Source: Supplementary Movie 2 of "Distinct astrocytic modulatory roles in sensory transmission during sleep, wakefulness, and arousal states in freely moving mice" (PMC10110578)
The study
The authors use two-photon imaging through a cranial window over the barrel cortex (the whisker area) of head-fixed mice, with electrical recordings, to study astrocyte calcium and sensory transmission in different brain states.

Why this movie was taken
It films the response to whisker stimulation in a waking mouse; a companion movie covers sleep. Astrocytes express the calcium sensor GCaMP6f (green, brighter when calcium rises), delivered by AAV under the astrocyte promoter GfaABC1D. Single panel, 256 by 256 pixels, 72 frames, no printed clock or scale bar. The supplement gives 2.2 s per series and stimulation at 60 s; if one series is one frame, that is near frame 28. The bottom quarter of the last frame is black. The waking state comes from the supplement; the main text cites this movie in a section on sleep, so the state is not fully certain. No structures are labelled.

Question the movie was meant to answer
Does astrocyte calcium change around whisker stimulation in a waking mouse, and if so where, when, how much and for how long?

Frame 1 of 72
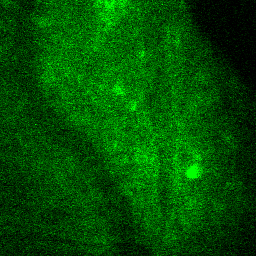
Astrocytes in the whisker barrel cortex fill the space between neurons with a mesh of fine, calcium-handling processes, and they wrap synapses and, through their endfeet, blood vessels. In other work, whisker deflection drives thalamocortical glutamate release, while arousal adds noradrenaline from the locus coeruleus. Noradrenaline acts on astrocytic alpha-1 receptors, whose Gq–IP3 signalling releases calcium from the endoplasmic reticulum, typically seconds after the neurons fire. Astrocytes can then feed back on synapses and vessels, so the stimulus tests whether these cells join in sensory processing in a mouse that is probably awake.

Before stimulation, the astrocyte network appears to be at baseline: GCaMP6f gives a dim, grainy haze across the neuropil, as expected of processes too fine to resolve and holding low calcium. A few patches are modestly brighter, perhaps somata or local calcium microdomains. One compact body is far brighter than the rest; it could be an astrocyte with high calcium or simply one with heavy sensor expression, and only its behaviour over time can separate these. The dark oblique band flanked by labelled tissue is probably a blood vessel, which contains no sensor, and the dark corner may be a larger surface vessel shadowing the tissue. One frame cannot show whether calcium is already fluctuating spontaneously.

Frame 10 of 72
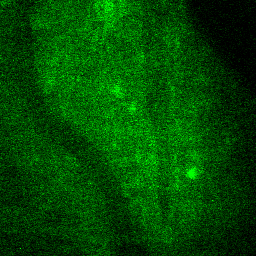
Most of the astrocyte network stays near its resting level through this pre-stimulus stretch, roughly 20 s if each frame is one 2.2 s series. GCaMP6f shows no wave crossing the neuropil and no new soma lighting up, and the modestly brighter patches keep their places and approximate brightness. Any release of calcium from internal stores there is therefore too small, brief or local to stand out from the grain. In other work, awake astrocytes show network-wide surges when noradrenaline rises with arousal or locomotion; their absence here suggests no such strong surge, though it cannot establish the mouse's state.

The compact bright body is the exception, and it is probably clearing calcium. Its brightest area shrinks by more than half, fastest over the first five frames and nearly complete by about frame 7, while the neuropil dims only about 10% and the tissue hardly moves. That fits the tail of a transient that began before the movie better than a constant glow from heavy sensor expression, although its centre stays saturated and a small focus change could add to the fall. This stretch is therefore a usable baseline for the neuropil, but not for this cell.

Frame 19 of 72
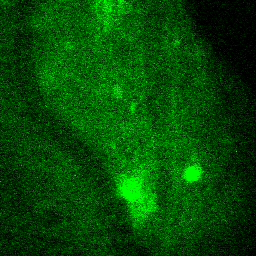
One astrocyte, or a small group, beside the presumed vessel releases calcium while most of the network stays quiet. GCaMP6f is near baseline there at frame 16, lights a diffuse, patchy territory at frame 17, and by frames 18-19 is strongest in a soma-sized core against the vessel edge, with a dimmer skirt of probable processes. This order suggests that calcium rose in the processes before the cell body filled, probably through IP3-driven store release, which amplifies itself once started. The core's position also fits an endfoot.

The compact body fires as well, having dimmed further until frame 15: it brightens at frame 16, one frame before the vessel-side territory, and its bright area roughly quadruples by frame 19. Its calcium is clearly dynamic. The tissue between the two shows no clear wave, so a shared local input or coincidence is as plausible as gap-junction spread. Other patches hold steady, which argues against a focus shift. At roughly 33-40 s, if the timing holds, this precedes stimulation and is probably spontaneous, so later responses must be judged against such events.

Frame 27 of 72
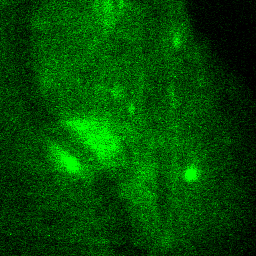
The first vessel-side astrocyte clears its calcium, a distant astrocyte then fires briefly, and new sites along the central vessel follow. In the first territory GCaMP6f is still strong at frame 20, loses about half its rise by frames 23-24 and is nearly at baseline by frame 27, a decay of roughly 15 s that fits SERCA pumps refilling the ER. The compact body falls too, but more slowly, losing about a third of its bright area.

The distant astrocyte lies beside the dark region that may be a surface vessel. Its strand along the dark edge brightens by frames 22-23, its small core peaks at frames 24-26, and both are dimming by frame 27. Strand before core again suggests release starting in a process or endfoot.

By frame 26 a wedge of astrocyte next to the central vessel, farther along the same side, has switched on, and by frame 27 an elongated patch on the opposite side joins it. Both lie along the vessel, suggesting endfeet or perivascular astrocytes. One cell wrapping the vessel, coupled endfeet or a shared signal could explain the pairing; no front crosses the tissue from the earlier sites. Onset falls near 55 s, just before nominal stimulation, so this is probably spontaneous, but a small timing error could make it evoked. Most of the neuropil remains quiet.

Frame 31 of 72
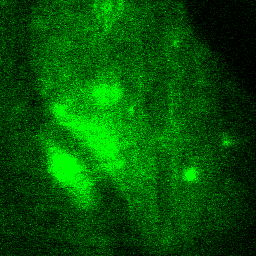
Calcium activity is now recruiting more astrocytes beside the central vessel, while sites that fired earlier recover. On the far side of the vessel, the slim patch fills into a soma-sized core within one frame, then extends more slowly along the vessel through frame 31, probably as calcium spreads from the cell body into processes or endfeet. The wedge opposite stays lit and lengthens along the vessel; its new end is hazy at frames 28-29 and a distinct bright knot by frame 31. Meanwhile, the distant astrocyte fades most of the way to baseline and the compact body drops to its lowest level since it fired.

Away from the vessel, an astrocyte whose territory held only a faint spot switches on at frame 30, after the haze around it rises at frame 29, again suggesting processes before soma. This stepwise order fits local spread through gap junctions or ATP, or a shared input reaching cells with different thresholds. A small isolated spot beyond the compact body, appearing abruptly at frame 29, favours some shared drive.

Recruitment spans nominal stimulation (about frame 28), as expected if whisker input added to activity already under way, but the earlier start prevents firm attribution. Much of the neuropil stays quiet.

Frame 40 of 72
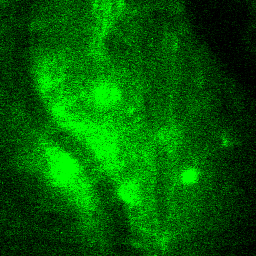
The astrocyte response is now widening and persisting, and some cells that fired earlier fire again. Along the central vessel, GCaMP6f rises in a perivascular patch toward one end from frame 32, strongly by frames 34-36. Toward the other end, the astrocyte of the first event refires: its core rises from frame 33, is distinct by frame 35 and fully bright by frame 37, centred on the same place as before. This time the core leads and its outer skirt follows over frames 35-38, the reverse of the first event, so release can start in different compartments of one cell. The compact body also refires, its bright area nearly doubling between frames 32 and 38.

A diffuse territory between the wedge and the compact body rises by about 60%, a branched strand farther off, perhaps endfeet on another vessel, lengthens by frame 40, and a patch beyond the refiring cell begins to light. These staggered onsets fit regenerative IP3-driven release, relayed between neighbours or set by each cell's threshold for a shared input.

The wedge and the soma across the vessel stay high for roughly 30 s, about twice the first event's decay. Continuing receptor drive, perhaps noradrenaline, plus calcium entry that refills stores would explain this. Activity that began before the stimulus could also have kept spreading, and display saturation hides any fall in the brightest cores.

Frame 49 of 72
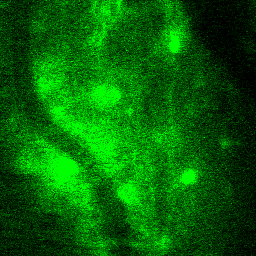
The distant astrocyte that fired briefly before stimulation now fires again, more strongly, while the perivascular group around the central vessel holds its calcium high. Its strand along the dark edge brightens first, at frames 43-44; by frame 45 GCaMP6f lights the core and a surrounding halo, and the core fills further by frames 46-47. Strand before core repeats the order of its first event, so release probably starts in a process or endfoot each time. The tissue toward the active group shows no advancing front, which weakens a simple in-plane relay. Onset is about 35 s after nominal stimulation, against about 5 s on average for whisker-evoked astrocyte calcium in awake barrel cortex (PMC10371106), so a second spontaneous event, a late threshold crossing or an out-of-plane path all fit better than a direct sensory response.

The soma across the central vessel also recruits its outer territory, which has been climbing slowly since about frame 37 and is well lit by frame 46, so here calcium probably spreads from soma into processes over some 20 s. The first wedge and this soma have stayed elevated for nearly 50 s. By contrast, the small isolated spot has lost about half its rise since its peak, and the branched strand fades modestly, suggesting each compartment balances release and clearance separately.

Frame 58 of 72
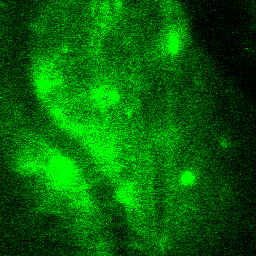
The astrocyte response passes its peak here: some cells hold or rise, but several sites are already clearing. The astrocyte away from the vessel, active since about frame 30, loses its uniformly bright core and looks patchier by frame 58. The refired astrocyte farther along the central vessel dims modestly, as does the branched strand. The compact body loses roughly a fifth of its bright area, the diffuse territory near it has shed about a third of its rise, and the patch beyond the refired cell has lost most of its rise. Meanwhile, the perivascular patch at the vessel's other end gains a brighter, broader core from about frame 50 to frame 58, and the saturated soma across the vessel stays high. No new soma joins, but a small spot beyond the perivascular patch switches on at frame 58. These opposite trends argue against uniform bleaching as the whole explanation, though a slight focus shift could contribute.

Clearance in the large perivascular cells is far slower than the first event's 15 s decay, so pumps are probably still working against continued IP3-driven release and calcium entry. The response persists roughly 65 s after nominal stimulation, beyond the 6-9 s astrocyte signals seen after a 5 s whisker puff in awake mice (PMC10371106); lasting neuromodulatory drive is plausible but not shown.

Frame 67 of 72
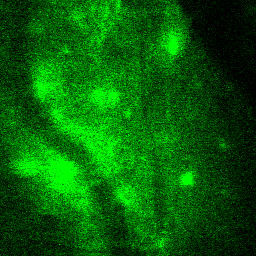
The astrocyte network is now in a slow, uneven decline: no new soma joins, and the large perivascular cells stay well above baseline about 85 s after nominal stimulation. The wedge, the perivascular patch and the refired soma each dim by several percent, and the strongly lit tissue shrinks by nearly a fifth. The astrocyte away from the vessel keeps two lobes, but its brightest core continues to contract, by about a third since frame 58. The isolated spot and the diffuse territory near the compact body have lost more than half of their rise. The small spot beyond the perivascular patch peaks at frames 59-62 and has mostly faded by frame 64, so brief local release can still start and end within about 15 s.

The exception is the outer territory of the astrocyte across the central vessel, which gains about a further tenth by frames 65-67 while its soma core looks slightly less solid. Calcium is therefore probably being sustained in processes as the soma begins to clear, although saturation and small tissue shifts make the soma's fall uncertain. Pumping probably now exceeds release and entry slightly in most cells. The dark vessel band keeps nearly the same width, so this prolonged perivascular calcium comes with no clear sign of dilation or constriction here.

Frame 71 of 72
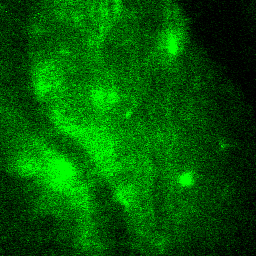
The perivascular astrocytes continue to lose calcium slowly, but none returns to baseline before the movie ends. GCaMP6f dims modestly along the wedge, in the refired soma farther along the vessel, in the astrocyte away from it, and in the outer territory of the astrocyte across it, whose saturated core also shrinks. The outer territory had been rising until now, so calcium in these processes may have passed its peak. Pumping probably still slightly exceeds release and entry. The distant astrocyte's core and the compact body hold nearly steady, which argues against uniform bleaching, although saturation could hide losses there and fine processes sharpen slightly, so a small focus shift may contribute.

Overall, astrocyte calcium rises strongly but patchily, mainly beside the vessel. About 95 s after nominal stimulation the main cells keep roughly three-quarters or more of their displayed rise, whereas the isolated spot, the diffuse territory and the patch beyond the refired soma keep only about a third. Recruitment widened after the stimulus, consistent with an evoked component, but it began slightly earlier and followed spontaneous firing in cells that later fired again. One trial cannot separate whisker input from arousal or ongoing activity; repeated, time-locked trials would be needed.

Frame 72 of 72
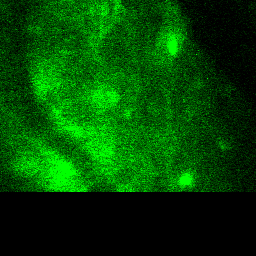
Most astrocytes hold their calcium over this last step, with no visible recruitment or recovery. The abrupt loss of signal across the bottom quarter is an incomplete scan, so it says nothing about calcium clearance there. It cuts off nearly all of the refired soma farther along the central vessel and the patch beyond it, while the perivascular patch at the vessel's other end remains in view.

In the scanned tissue, GCaMP6f stays high in the wedge, the soma across the vessel, the astrocyte away from it, the distant astrocyte and the compact body, with differences close to frame-to-frame flicker. The outer territory of the astrocyte across the vessel dims by nearly a tenth, extending the fall that began after frame 69, so its processes are probably still clearing calcium. One roughly 2 s step is short compared with the slow decline seen earlier, so it cannot show whether pumping continues to outpace release and entry elsewhere. The movie therefore ends with the response unresolved, roughly 95 s after nominal stimulation. Its full duration is unknown, and lasting receptor drive, slow store cycling or ongoing arousal could each probably sustain it.

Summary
Cortical astrocytes reach synapses and vessels. In other work, glutamate or noradrenaline drives them, through Gq–IP3 signalling, to release calcium from the ER. Assuming 2.2 s per frame, most of the network was quiet until about 33 s, although one compact cell was losing calcium from the start. That cell and an astrocyte beside the presumed vessel then fired (frames 16-20); the vessel-side cell was nearly back at baseline by frame 27. A distant astrocyte fired briefly at frames 22-28. From frames 26-27 (55-57 s), astrocyte territories on both sides of the vessel lit up, just before nominal stimulation at 60 s. Recruitment then widened: an astrocyte away from the vessel at frame 30 (64 s), others along the vessel at frames 32-37 (68-79 s), including the first cell refiring, and the distant cell refiring at frames 44-46 (95-99 s). Activity peaked at roughly frames 37-58, then declined slowly and unevenly. Persistent receptor drive and calcium entry probably opposed SERCA pumping.

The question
The movie answers this partly. Astrocyte calcium clearly rises around stimulation, mainly in perivascular cells, with one cell away from the vessel, a distant cell and the compact body joining (frames 26-46). GCaMP6f goes from near haze to display saturation in some cores, so the rise is large but cannot be quantified. The main cells keep roughly three-quarters or more of their displayed rise at least 95 s after nominal stimulation, while smaller sites lose about two-thirds, so full duration is unknown. Causation is unresolved: three cells fired before the stimulus (frames 16-28), and frames 26-27 precede it, although a small timing error could reverse that last order. In awake barrel cortex, a 5 s whisker puff raises astrocyte calcium after about 5 s, for 6-9 s (PMC10371106), so much of this response is later and longer than a typical sensory one. The companion sleep movie shows only small local events, one peaking about 25 s after nominal stimulation and fading in about 15 s. One trial per state, without a stimulus marker or an arousal record, cannot isolate whisker input, and the waking state is not visible.

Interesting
The vessel-side cell of the first event refired with its core in the same place (frames 18-20, 35-45). The first rise lit the processes before the core; the second lit the core before the skirt and lasted far longer. I am fairly confident this is the same cell; the stronger drive is a guess. Single-cell labelling and repeated trials, with alpha-1 receptor or IP3R2 blockade, could test this.

Activity favours both sides of the vessel (frames 27-67), yet the dark band's width shows no clear change. Endfeet may share coupling or a vascular signal; I am confident of the pattern, but not the mechanism or vessel identity. Vessel dye with diameter measurement, and connexin deletion, would help.

The distant cell fired twice (frames 22-28 and from 44), its strand leading its core by a frame or two each time. A process or endfoot may be its preferred trigger site; confidence is moderate, because the sampling is coarse. Faster, volumetric imaging would show where each event starts.

